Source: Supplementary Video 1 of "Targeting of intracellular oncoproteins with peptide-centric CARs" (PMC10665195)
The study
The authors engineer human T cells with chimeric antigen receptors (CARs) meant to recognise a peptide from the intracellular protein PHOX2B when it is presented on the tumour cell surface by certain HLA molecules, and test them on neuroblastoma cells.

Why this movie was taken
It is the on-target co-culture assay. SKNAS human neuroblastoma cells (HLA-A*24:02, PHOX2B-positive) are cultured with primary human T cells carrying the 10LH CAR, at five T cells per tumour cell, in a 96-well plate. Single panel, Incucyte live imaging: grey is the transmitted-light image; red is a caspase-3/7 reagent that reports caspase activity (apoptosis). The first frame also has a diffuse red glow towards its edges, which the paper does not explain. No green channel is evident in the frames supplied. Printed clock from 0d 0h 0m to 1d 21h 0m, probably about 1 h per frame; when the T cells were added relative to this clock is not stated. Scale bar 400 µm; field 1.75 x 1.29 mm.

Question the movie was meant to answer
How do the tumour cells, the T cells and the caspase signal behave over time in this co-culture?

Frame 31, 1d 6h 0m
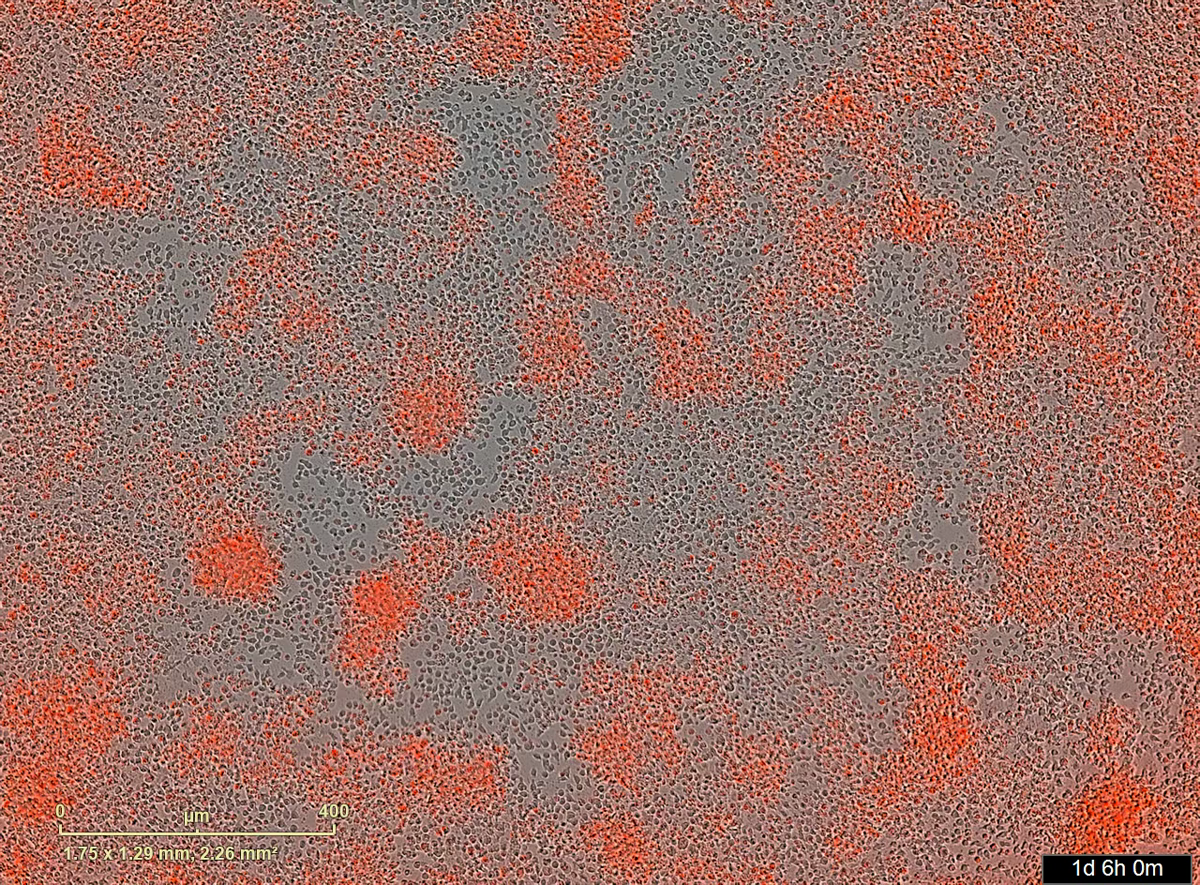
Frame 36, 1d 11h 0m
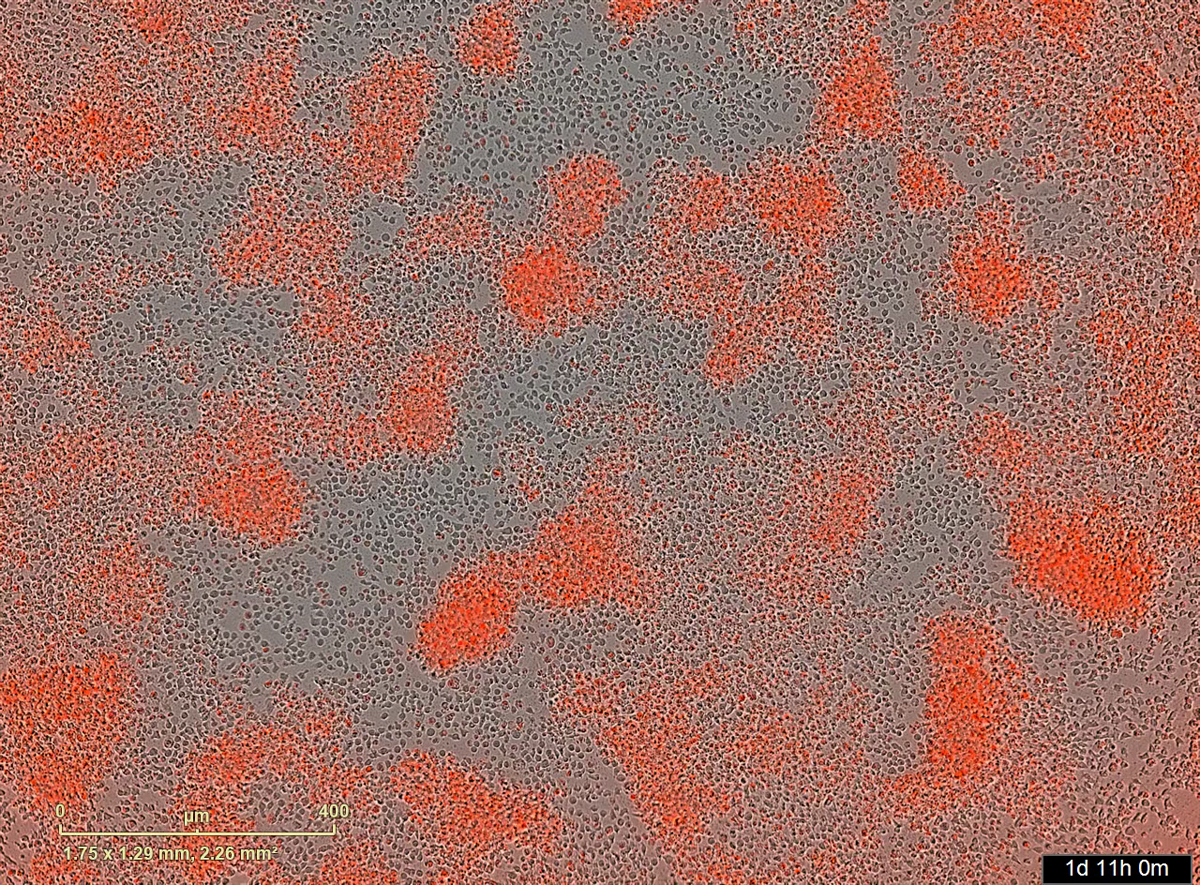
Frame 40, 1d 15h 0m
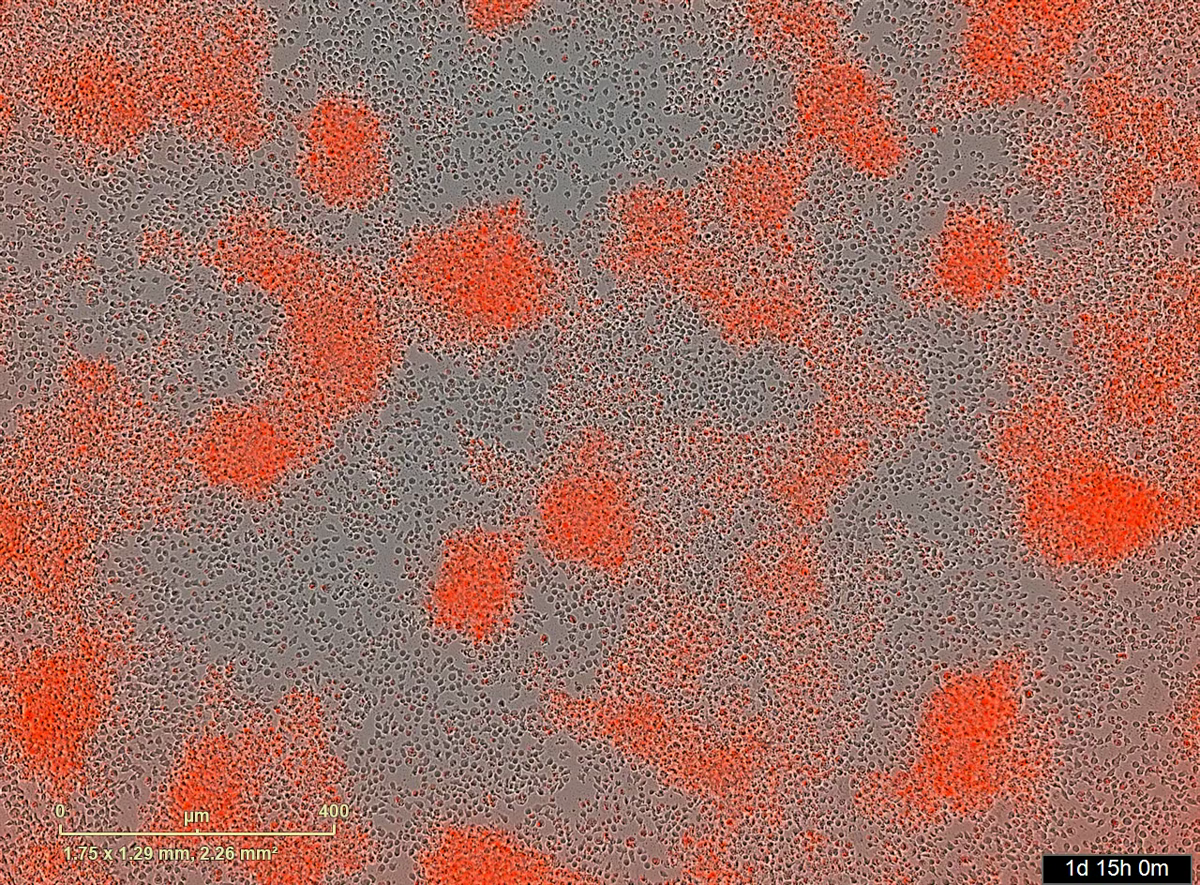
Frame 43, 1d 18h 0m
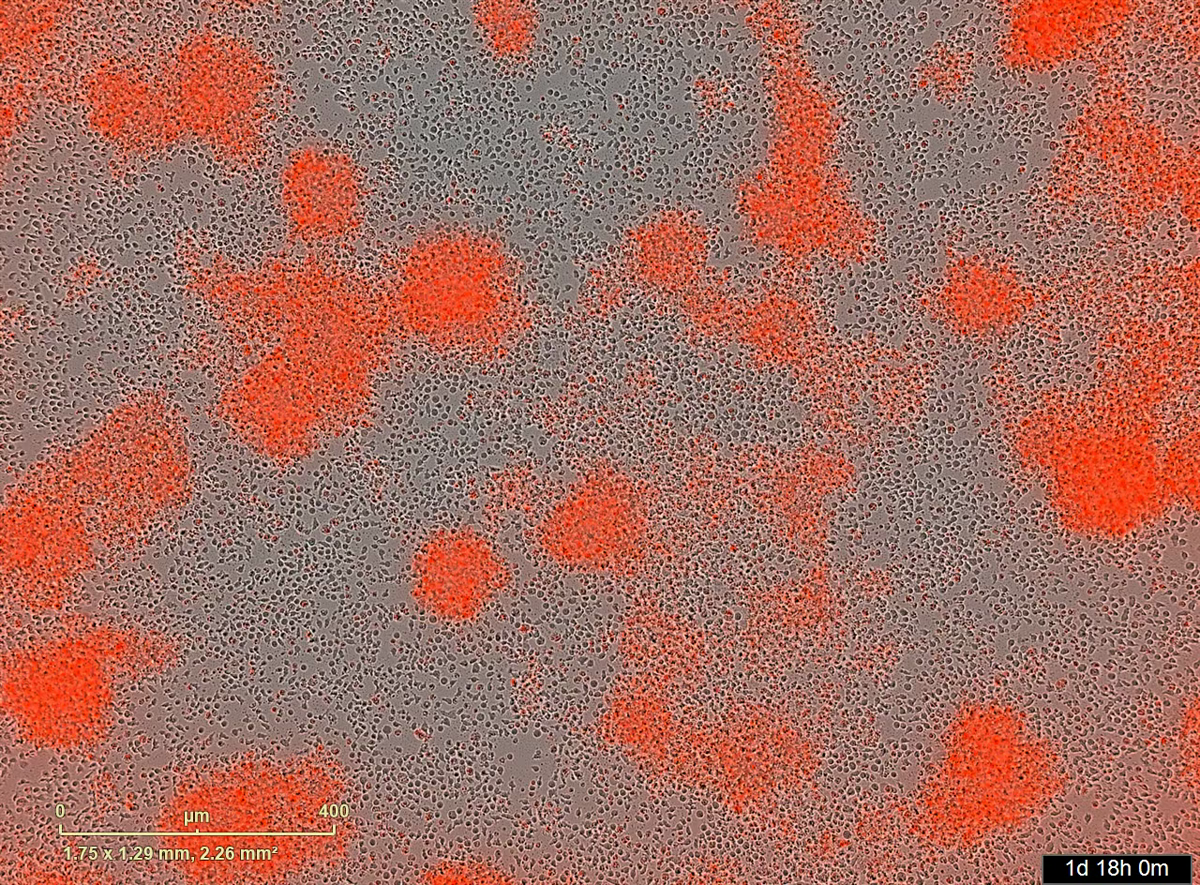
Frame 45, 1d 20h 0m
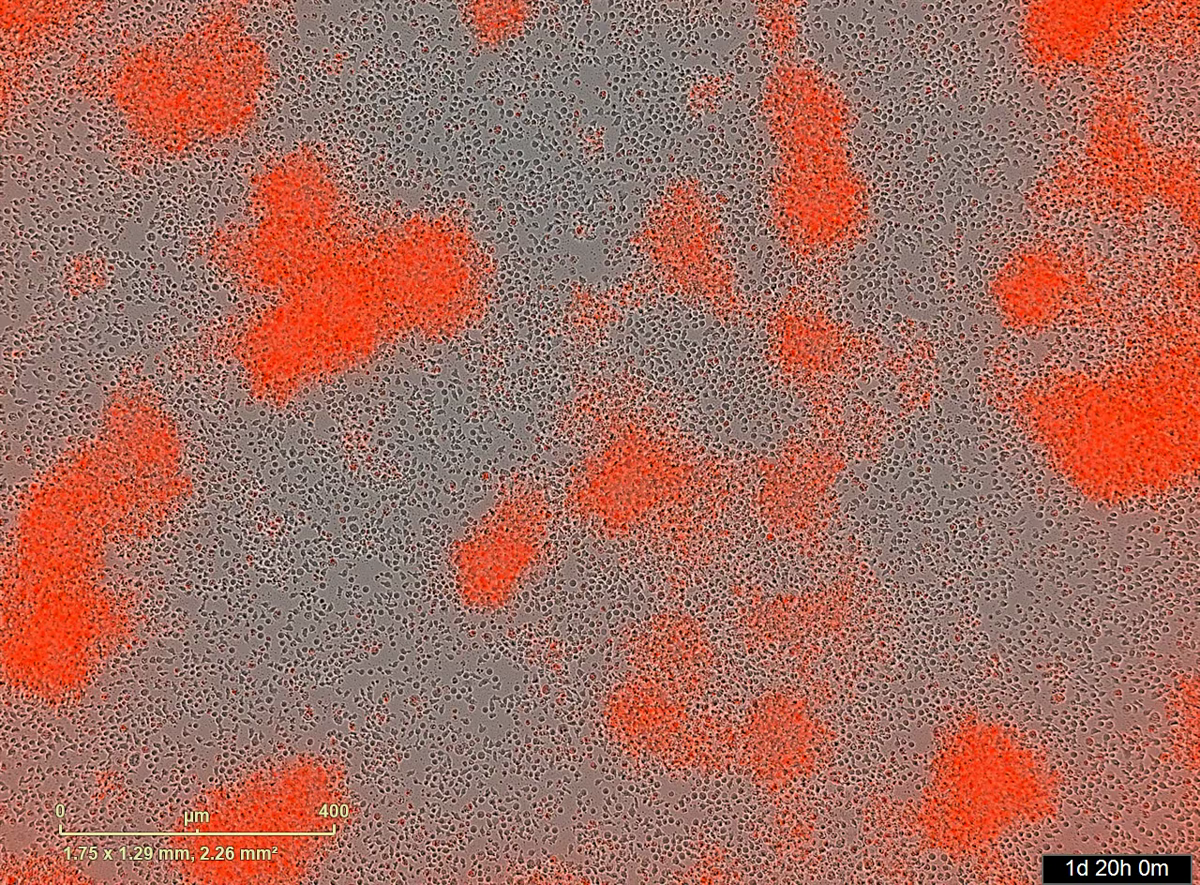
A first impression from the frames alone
The culture demixes into caspase-positive aggregates and a caspase-negative dispersed population. Seen: positive cells are still widely intermixed at about 24 h, but by 42 to 45 h most lie in sharply bounded bodies, while separate small cells in clearings are mostly negative even where closely packed. Inference: this looks like cell sorting, which could arise from altered adhesion of dying cells, activated T cells holding corpses, or death occurring only inside aggregates. Preferential retention of positive cells would mean that clump brightness is a poor local readout of killing.

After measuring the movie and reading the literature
Dying-cell signal gathers into clumps, clearing between
In one filmed well of engineered T cells killing neuroblastoma cells, the cell-death signal first appears scattered, then concentrates into moving, merging clumps, while spaces with mainly unlabelled cells open between them.

What is missing comes first. The claim of cell sorting needs single-cell tracking, a marker for each cell type and a test with pre-killed cells. None can be run on an hourly two-channel overlay, and the composition of thick bodies cannot be read. An optical-flow test of inflow failed its own control.

What is seen, in one well, is a late sharpening of the caspase pattern. T cells arrive in the field around frames 3-4. Red then rises in scattered cells and small patches, and at 24 h no 100-um tile is strongly red. Between frames 37 and 46, intermediate tiles fall from 118 to 69 of 176, dim ones rise from 19 to 46 and bright ones from 12 to 32, while mean red changes little. Negative objects surrounded only by negatives rise from 43% to 62%. All 20 bodies present at frame 40 have brighter descendants at frame 46, and 7 of 20 final bodies are fusions. The first reader's 'most' positive cells in bodies is softer: 39-61% of the signal, depending on threshold.

One test came out against a simple version. Fixed places do not polarise: 47 of 94 dim tiles lost red and only 21 of 47 bright ones gained it between frames 40 and 46. The bodies move, so the sharpening is a rearrangement plus continued brightening, not fixed sites filling as others empty. The fall in red outside bodies is also partly a threshold effect, and most of the dimming of the median comes in frames 44-46.

The off-target movie has no bodies (0 of 176 tiles above 35), which links the pattern to productive recognition, although tumour line and density also differ.

The best explanation is ordinary: CAR T cells cluster on antigen-bearing cells, clusters merge and carry tumour material, and surplus T cells stay dispersed, as reported in patterned arrays. Continued death inside clusters, including T-cell death, surely or probably adds: red in one fusing window nearly doubled before levelling off. Pile-up exaggerates brightness.

The paper names clustering with cleaved caspase as its visual readout and prints this end state in Fig. 4a, with similar bodies in ED Figs. 10a and 15b. Its survival curve in Fig. 4b uses tumour GFP, so a warning about clump brightness does not touch its conclusion. What is left is a measured time course of a known kind of clustering. Selective corpse capture remains possible, about 0.2, and untested.

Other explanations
1. Death, of tumour cells or of T cells, continues mainly inside clusters and no sorting is needed: 0.2 as main cause, probably contributes. For: window red 3.75M to 7.35M; field mean rises to frame 44; 5 of 20 final bodies have no frame-40 ancestor. Against: it does not by itself lower the field median and 25th percentile.
2. Pile-up and display scaling: 0.1 as main cause, certain contributor. Compaction sums light through depth; red near saturation in 0.8% of pixels. Against: resolved, mostly unlabelled cells in clearings, fewer intermediate tiles.
3. Red cells between clumps lyse, lose dye or float off: about 0.05 as main cause; not excluded, because no cell was followed. The last-frame drop of the field mean (59.5 to 56.8) fits some loss.
4. Adhesion change of dying tumour cells alone: not separable here; no pre-killed-cell control.
5. Splice, bleaching, edge glow: rejected. Only the last frame is a duplicate; the interior-only field shows the same CV rise, 0.51 to 0.88.

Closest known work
Nearest: PMC6891905 (opened in passages). Same: small CAR T clusters merge into large ones that envelop tumour cells and carry them; at lower E:T some 60% of CAR T cells cluster and the rest stay dispersed. Different: labelled myeloma cells on patterned islands, 18 h. Left as new here: only the measured late sharpening of a caspase signal in an unpatterned SKNAS well.
PMC7669268 (opened in passages): homotypic chemokine recruitment of CTLs and CAR T cells; no sorting of dead cells.
PMC6143661 (opened in passages): LFA-1/ICAM-1 T-cell aggregation; no corpse capture.
PMC11291893 (not opened, abstract): 4-1BB CAR, T-cell clusters and T-cell death. The paper's ED Fig. 9b construct carries 4-1BB, so death of T cells inside clusters is a live rival.

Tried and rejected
Optical flow for convergence: failed its positive control, discarded. Fixed-tile polarisation: came out against a simple 'dim places empty, bright places fill' claim, which I dropped. Summed red outside bodies: biased by threshold reclassification, replaced by field percentiles and tile counts. End-selected clearing mask: kept only as a description. Positive fraction by low-red or high-red region: partly circular. Negative fraction inside bodies, the refutation test named by the first reader: not measurable because of haze and pile-up. Object density does not capture depth. Early neighbour correlation is inflated by the edge glow. Bare-substrate fraction changes only from 0.002-0.005 to 0.012. Searches for dead cells held in T-cell clusters gave nothing closer than the array paper.

